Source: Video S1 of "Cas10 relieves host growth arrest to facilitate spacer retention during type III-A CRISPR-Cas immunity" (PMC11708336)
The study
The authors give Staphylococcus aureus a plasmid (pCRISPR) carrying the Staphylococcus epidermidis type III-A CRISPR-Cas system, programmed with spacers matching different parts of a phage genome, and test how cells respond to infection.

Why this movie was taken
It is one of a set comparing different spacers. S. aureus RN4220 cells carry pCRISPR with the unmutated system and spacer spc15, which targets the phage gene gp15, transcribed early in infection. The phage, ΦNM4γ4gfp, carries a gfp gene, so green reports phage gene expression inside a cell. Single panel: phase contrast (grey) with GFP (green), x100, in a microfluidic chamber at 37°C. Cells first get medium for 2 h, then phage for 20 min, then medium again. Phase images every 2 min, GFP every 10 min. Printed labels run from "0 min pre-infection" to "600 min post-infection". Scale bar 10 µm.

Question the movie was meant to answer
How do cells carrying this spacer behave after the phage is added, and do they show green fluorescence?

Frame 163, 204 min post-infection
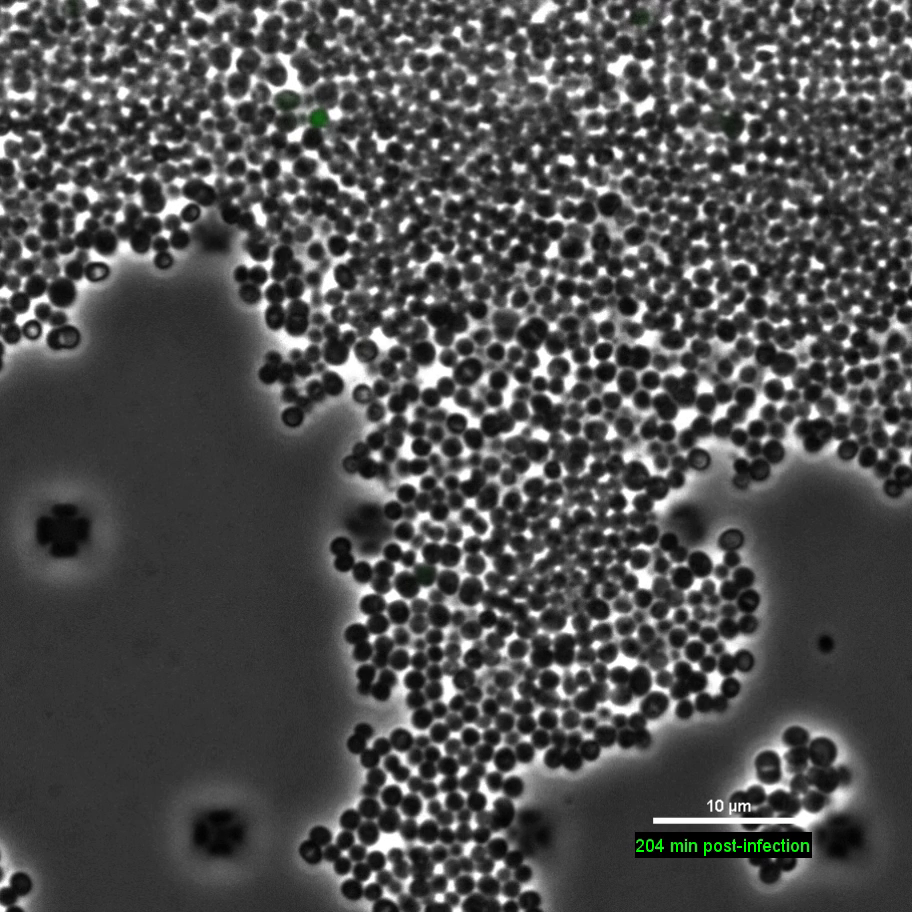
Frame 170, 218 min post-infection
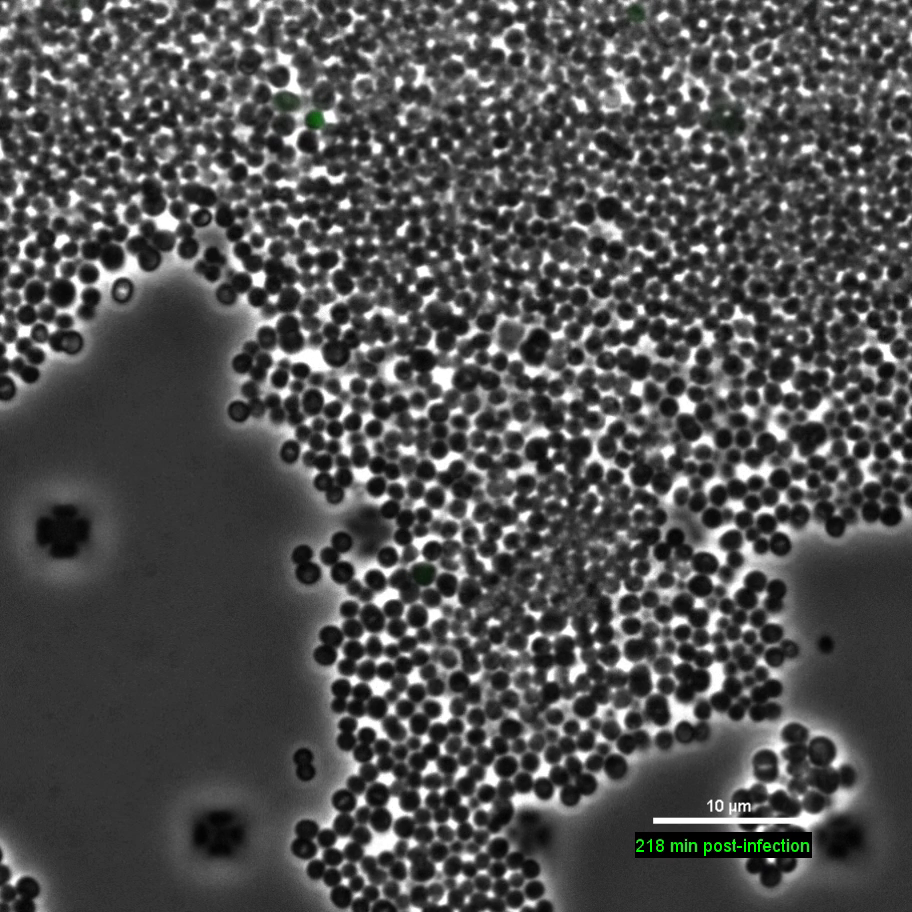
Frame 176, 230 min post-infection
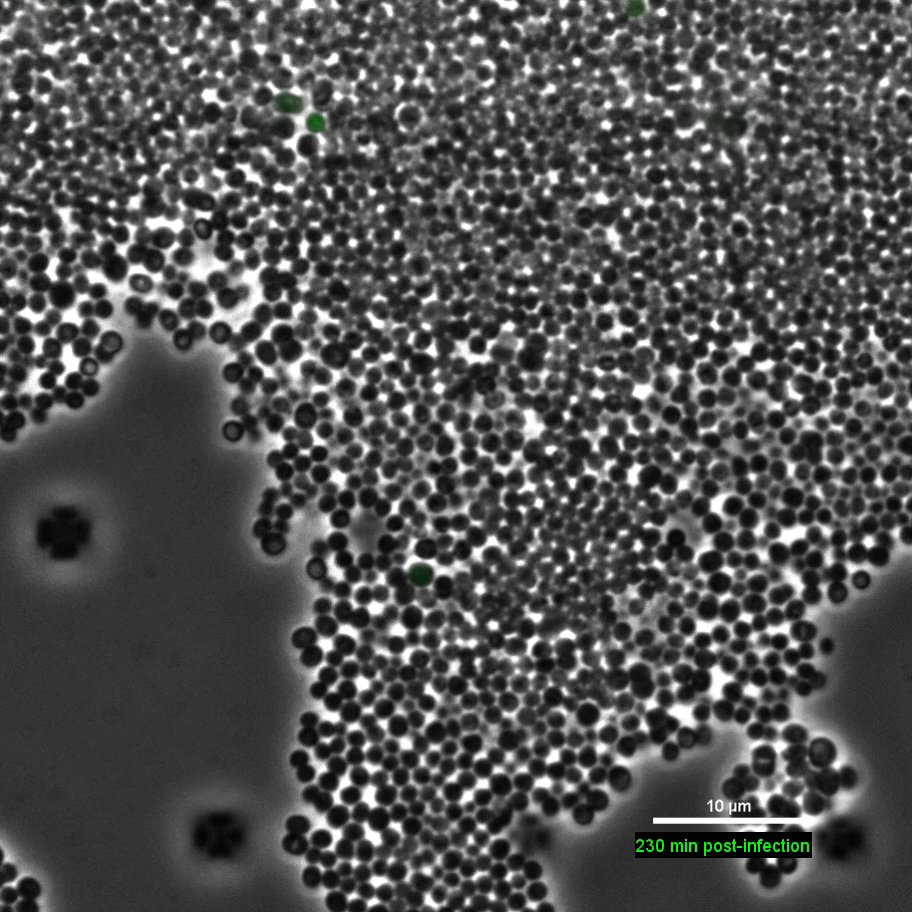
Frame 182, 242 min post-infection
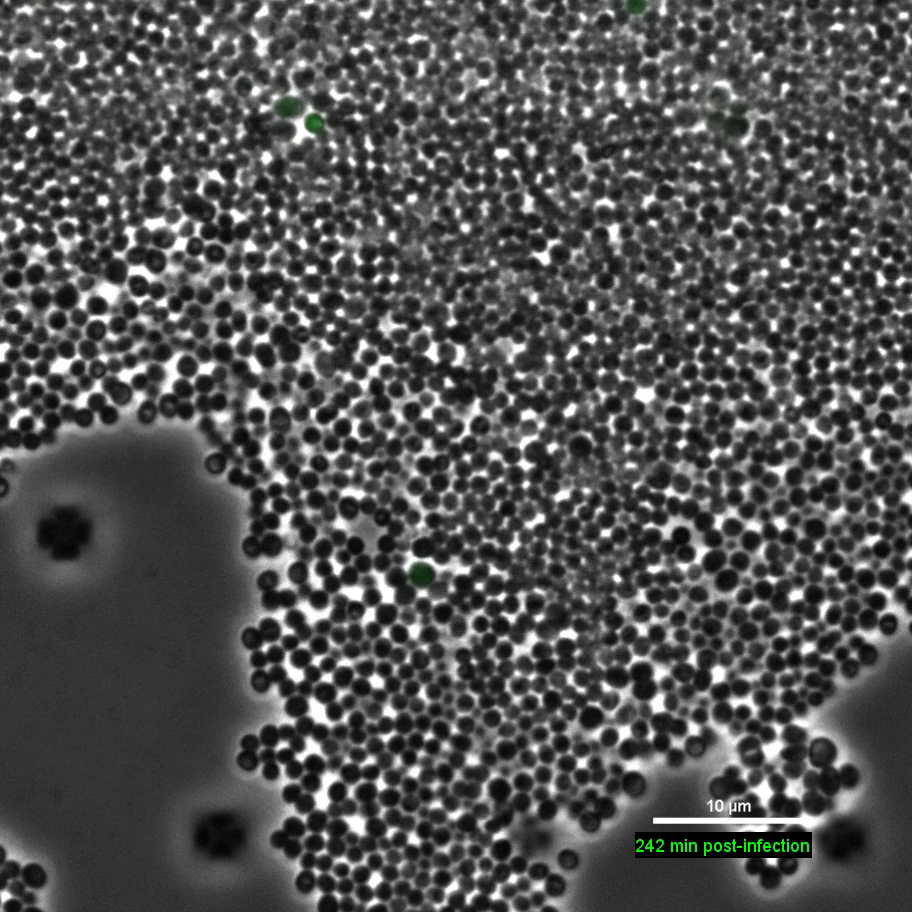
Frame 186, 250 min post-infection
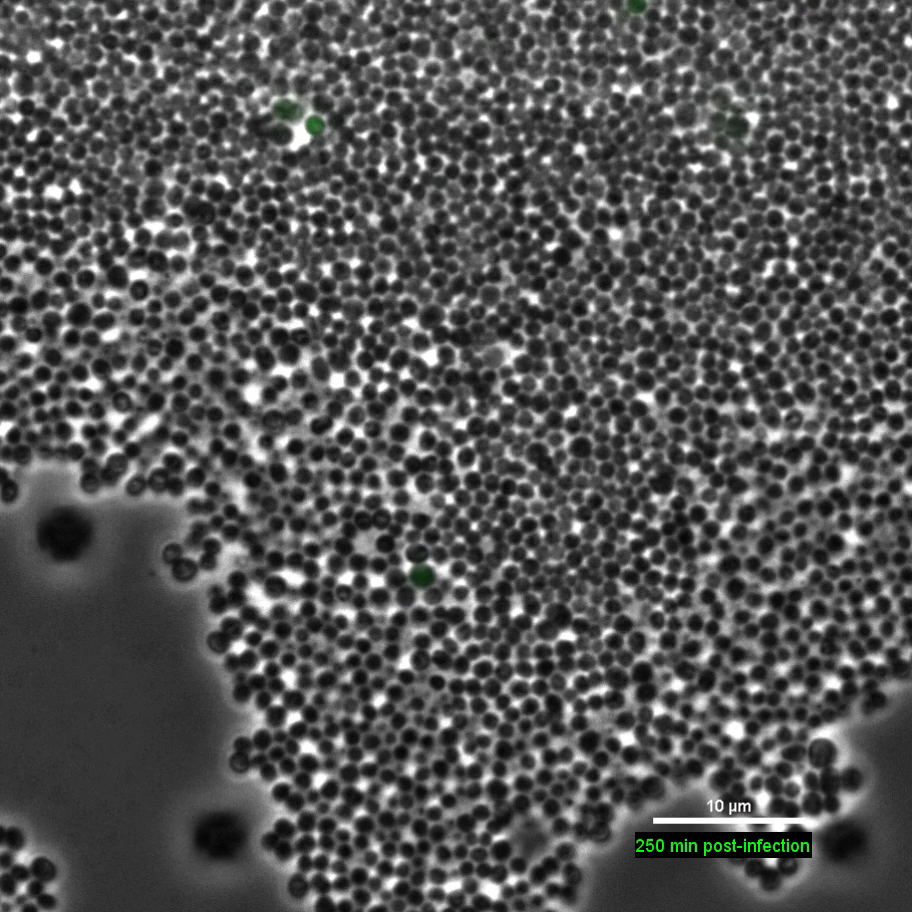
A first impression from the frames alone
Phage expression rises slowly for over two hours in a recovered colony, then the cell vanishes. In spc47 cells of the companion movie, GFP appears in most cells within about an hour. Here one cell in a colony that has already recovered becomes weakly positive only about three hours after infection. It keeps brightening, looks swollen, and loses its dark body between 310 and 312 min, with GFP gone soon after. No neighbour lights up. The late onset suggests either phage DNA that survived in a lineage that kept dividing, or a secondary infection by late-released phage. The slow rise suggests a lytic programme held back by targeting. Sudden loss with no spread would then be either a burst of few or defective phage, or infection of immune neighbours. All of these are inference.

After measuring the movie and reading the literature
One late-infected cell swells, then bursts, among immune neighbours
In one bacterial colony protected by a CRISPR spacer, a single cell turned green with phage gene expression from about 2.7 hours after phage exposure, stopped dividing, swelled and burst at about 5.2 hours, while its much dimmer sister divided again.

First, what is missing: there is no phage sequence, no spacer genotype, no phage DNA label and no density-matched untargeted movie here, so the cause of this event is untested. It is one cell.

Seen. Cells carrying spc15 mostly grow through phage exposure without turning green. One cell in the central colony does, late. Its mother is just visible in GFP at about 160 min. The signal climbs from 1 to 42 units by 280 min and holds at 41-45 to 310 min. The cell widens from 1.18 to 1.59 um while its neighbours shrink, and it does not divide again. Between 310 and 312 min its dark body becomes a bright ghost; GFP is gone at the next image. Neighbours do not change, so this is lysis, not focus or displacement. It is the only one of 4 onset-traced green cells in the movie to burst.

Its sister, formed at septation around 180-200 min, is much dimmer (about 1 against 5-8 units) and divides by about 220 min. But a probable sister descendant looks faintly green before and after the burst, so complete clearance is not shown. A weak patch near the ghost at 360 and 400 min slightly exceeds random positions, while four other time points do not.

Is it slow? First visible GFP to lysis takes about 150 min. Untargeted cells in Fig. S1F turn bright by 48 min and nearly all lyse by 138 min, which allows up to 120 min, and one never lyses. The contrast is therefore modest. Three of 4 green cells here rise over 80-120 min and one over 40 min; crowding could be the reason. One spc36 cell with the intact system swells and bursts at about 326 min, another candidate survived, and cells targeting without Csm6 swell and lyse slowly.

I lean to partial restraint by targeting (about 45%), closely followed by late escaper infection in a slow-growing colony (about 40%): the paper measures a phage surge about 2.5 h after infection of spc15 culture and finds target deletions.

The paper says only that most spc15 cells lack GFP; its Fig. 1F crop seems to omit this cell, though the spc36 row shows swollen green cells. The preprint's wording, no green fluorescence nor lysis, has at least this exception. Rare failure and escapers are already known in this system. What is left as new is a timed single-cell course with a dimmer, dividing sister: a modest, one-cell result.

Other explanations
1. Late infection by an escaper phage, with slow kinetics due to the packed colony (about 40%). For: in spc15 flask culture phage falls and then surges about 2.5 h after infection, and all 10 sequenced plaques per target carried deletions (Fig. 6A); onset near 160 min matches. Against: no clear spread to neighbours; flow in the chamber differs from a flask. Untested: phage sequence.
2. Loss or mutation of pCRISPR or the spacer, then infection (about 10%). For: rarity. Against: the closely related sister stays much dimmer and divides. Untested: genotype.
3. Non-phage death or autofluorescence (about 4%). Against: strong cell-specific GFP; the mock panel of Fig. S1F shows only diffuse late green.
4. Focus, overlap or dislodgement (about 1%). Against: ghost in place, neighbours unchanged.

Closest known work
Nearest: PMC11708336 (source, passages opened). Same strain and phage; most, not all, spc15 cells dark; late phage surge and target-deletion escapers. Left as new: one timed single-cell course from first GFP to lysis, with a dimmer sister that divides.
PMC10888962 (preprint, passages opened): says spc15 cells grew 'without detection of green fluorescence nor lysis'; this one cell is an exception to that wording. Same escaper surge.
PMC12409350 (passages opened): CRISPR-immune Pseudomonas single cells show division lag and filamentation in a subpopulation while protected from lysis; same theme of uneven protection, different system, no slow GFP course in the passages read.
PMC10561596 (not opened, abstract only): E. coli, variable clearance of targeted invaders; growth and division raise the chance of clearance; no phage lysis in the abstract.

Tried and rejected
Focus change or dislodgement: rejected. Green at frames 217-220 is the stale 310 min image, not lingering fluorescence. Automated losses in Video S2 (43 hits) and S4 (10 hits): many imaged hits were drifting cells, so these counts were not used. Tracker positions before frame 141 were off the cell and not used. Lineage back to 60 min was not traced because of crowding and colony drift. Absolute brightness was not compared between movies: display scaling differs and Videos S3 and S6 saturate. My earlier statement that untargeted lysis follows visible GFP within about 90 min was too tight; the panels allow up to 120 min. My earlier treatment of all neighbour green as glare was also too strong.

